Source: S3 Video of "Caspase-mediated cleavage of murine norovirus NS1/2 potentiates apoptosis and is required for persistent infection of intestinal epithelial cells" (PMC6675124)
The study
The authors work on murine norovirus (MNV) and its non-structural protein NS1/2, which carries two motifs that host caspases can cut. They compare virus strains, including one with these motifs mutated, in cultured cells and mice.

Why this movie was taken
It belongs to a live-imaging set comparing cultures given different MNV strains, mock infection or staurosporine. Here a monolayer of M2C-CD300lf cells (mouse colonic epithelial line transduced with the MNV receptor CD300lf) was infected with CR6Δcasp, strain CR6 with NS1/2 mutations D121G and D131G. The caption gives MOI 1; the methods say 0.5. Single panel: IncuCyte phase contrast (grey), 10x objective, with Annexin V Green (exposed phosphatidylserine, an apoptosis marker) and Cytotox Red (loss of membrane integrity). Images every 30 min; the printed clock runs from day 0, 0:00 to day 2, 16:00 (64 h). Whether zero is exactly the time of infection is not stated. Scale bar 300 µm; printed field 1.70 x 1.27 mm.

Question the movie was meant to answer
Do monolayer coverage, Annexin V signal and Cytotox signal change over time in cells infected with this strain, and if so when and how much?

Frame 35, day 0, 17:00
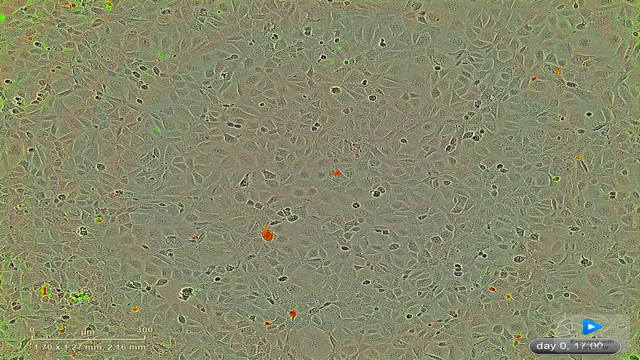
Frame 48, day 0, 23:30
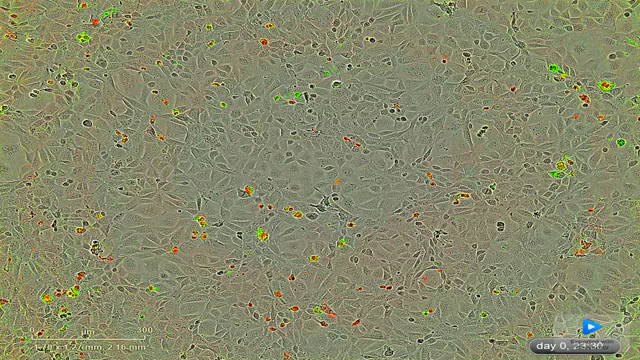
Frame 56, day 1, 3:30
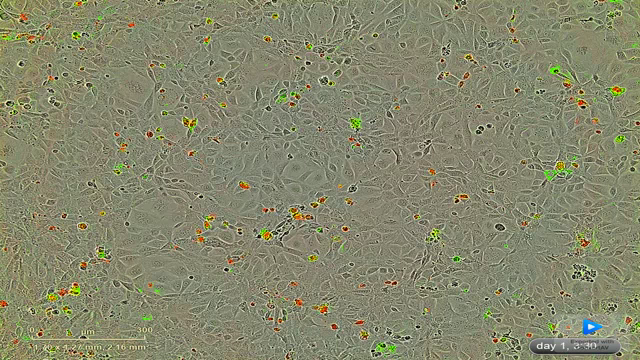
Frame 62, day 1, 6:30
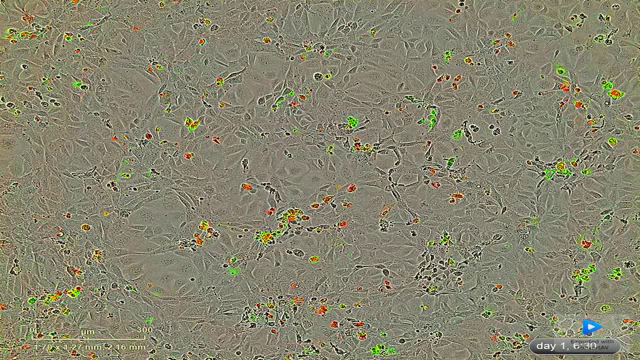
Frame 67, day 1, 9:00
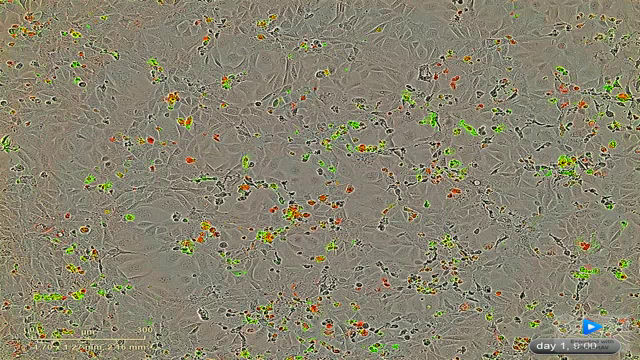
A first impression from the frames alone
One early rupture-type death marks the site where the largest death focus later forms. Seen: a large cell becomes strongly Cytotox-positive by 16:30 and gains an Annexin V rim by 18:00 to 20:00. Two rounded, unlabelled neighbours are Cytotox-positive by 18:00. A string of contracted cells fills in beside them by about day 1, 3:30, and this site stays the core of the largest focus to the end. Established: one MNV replication cycle takes several hours to about half a day. Inference: the gap of roughly 10 h between the index death and the neighbour collapse fits one round of local spread. The first pair is too quick for that and more likely shared the original infection. If so, early lytic-looking cells may be productive sources of later foci. One focus is only an example, and chance overlap is possible.

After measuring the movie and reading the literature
Early dead cell is not a special seed
In one virus-infected gut-cell culture, a cell that died early lies inside what ends as the largest patch of dead cells, but that patch formed late by the joining of separate death sites, the surroundings of this cell were mostly no worse hit than those of 35 other early dead cells, and whether virus spread locally from it remains undecided.

What cannot be tested comes first: the movie has no viral marker and no block to spread, so the cause of any neighbour death is open.

The events described are mostly real, in one focus of one movie. A large cell in a CR6Δcasp-infected monolayer takes up Cytotox between frames 33 and 34 (16:30) and gains an Annexin V rim by about 17:30-18:00; two rounded cells follow at 17:30. From frames 51-52 cells beside the index body contract, forming by frames 55-56 a string to the pair that labels by 58-64. The delay is 8.5-9 h. By frame 129 the place lies in the largest labelled patch.

The founder story is weaker. The pair is about 97 um away, and the string joins both sites, so its source is ambiguous. The site does not remain the core of the largest focus: at frame 87 the patch at the index site is outside the top eight and the pair patch is separate; they join later, with a patch from above. New label near the index ranks 8, 25, 17, 14 and 6 of 36 early deaths over time. The pair, however, ranks 2nd-4th, and 27 of 36 early-death sites beat the random median at frame 71.

Do early deaths generally precede nearby ones? New label builds up within 30 um of earlier labelled bodies, but in mock too, so this does not show viral spread. A space-time test gave 25 pairs against 16.8 expected at 8-14 h within 60 um (p=0.017; p=0.038 without this focus). It is sensitive enough to detect 15 planted daughters in 90% of runs. But it is significant at 1 of 5 detector settings, and a narrower 9.5-12 h lag at 2 of 5. Early-versus-late tests gave p=0.11 at 60 um, and p=0.024 at 100 um for the 21 earliest deaths. CW3 and CR6 lacked the lag (0 of 2); CR6 instead had near-simultaneous neighbouring deaths.

The paper plots well-level curves and stills. It reports about 10% antigen-positive cells at 14-24 h with no significant later rise for CR6Δcasp: uninfected neighbours existed, but extensive second-round infection is unlikely. Delayed death around a plaque core is established for other viruses.

Conclusion: a real sequence at one site; an index cell that is not exceptional; local spread possible, unproven. A reporter virus, or neutralising antibody added after entry, would decide.

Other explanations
1. One local round of virus spread from index and/or pair, about 30%. The decisive tests (viral marker; antibody after entry) cannot be run here. For: 8.5-9 h delay; local 8-14 h excess at one setting of five, 9.5-12 h excess at two of five; earliest deaths versus later ones within 100 um p=0.024; only about 10% of cells antigen-positive at 14-24 h, so uninfected neighbours were available. Against: the other settings; absent in CR6 and CW3; the paper finds no significant rise in CR6Δcasp-positive cells to 32 h.
2. Shared patch of first-round infected cells dying at different times, about 12%. CR6 has an excess of near-simultaneous deaths within 100 um (p<=0.04 at five of five settings); in this movie it is not significant (p=0.08-0.34).
3. Damage or death signals from dying cells without new infection, about 8%. Not separable from 1.
'Rupture-type' is not shown: red before green may reflect display thresholds and 30-min sampling.

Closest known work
Nearest, opened in passages: PMC8310316, real-time plaque assay in VSV, yellow fever virus and HSV-1: first cells form the plaque core, neighbours follow, membrane permeabilization after a delay. Same idea; different viruses and true expanding plaques. Left as new: only a single-focus time course in norovirus-infected epithelial cells, cause untested.
PMC6675124 (source, opened): links death and spread in the same cells at population level.
PMC4863613 (opened in passages): simulation of cell-free and cell-to-cell plaque spread for adenovirus and vaccinia.
PMC2753316 and PMC4587671: listings only, not opened (MNV caspase live imaging; Plaque2.0).

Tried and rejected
Area growth around seeds with a toroidal null: positive, but also in mock. Phase-only dark clumps: at most 0.22% of the main field at sampled frames; main 0x at 15-30 um at frames 58 and 64 but 6.1x at 70 (p=0.015); CR6 5.8x at 58 (p=0.025); mock 8.6x at 30-50 um at 64 (p=0.02); too sparse to use. First planted-daughter control was mis-built (mothers' times shuffled) and failed; replaced by a check. Template tracking jumped between bodies. Two scripts returned no output. Collapse patches elsewhere at frames 56-66 were seen but not counted, and their distance from early labels was not measured, so they are not used as evidence. Drift and 4-6 px jumps (frames 102-113, 125-128) were registered; frame 130 nearly repeats 129.

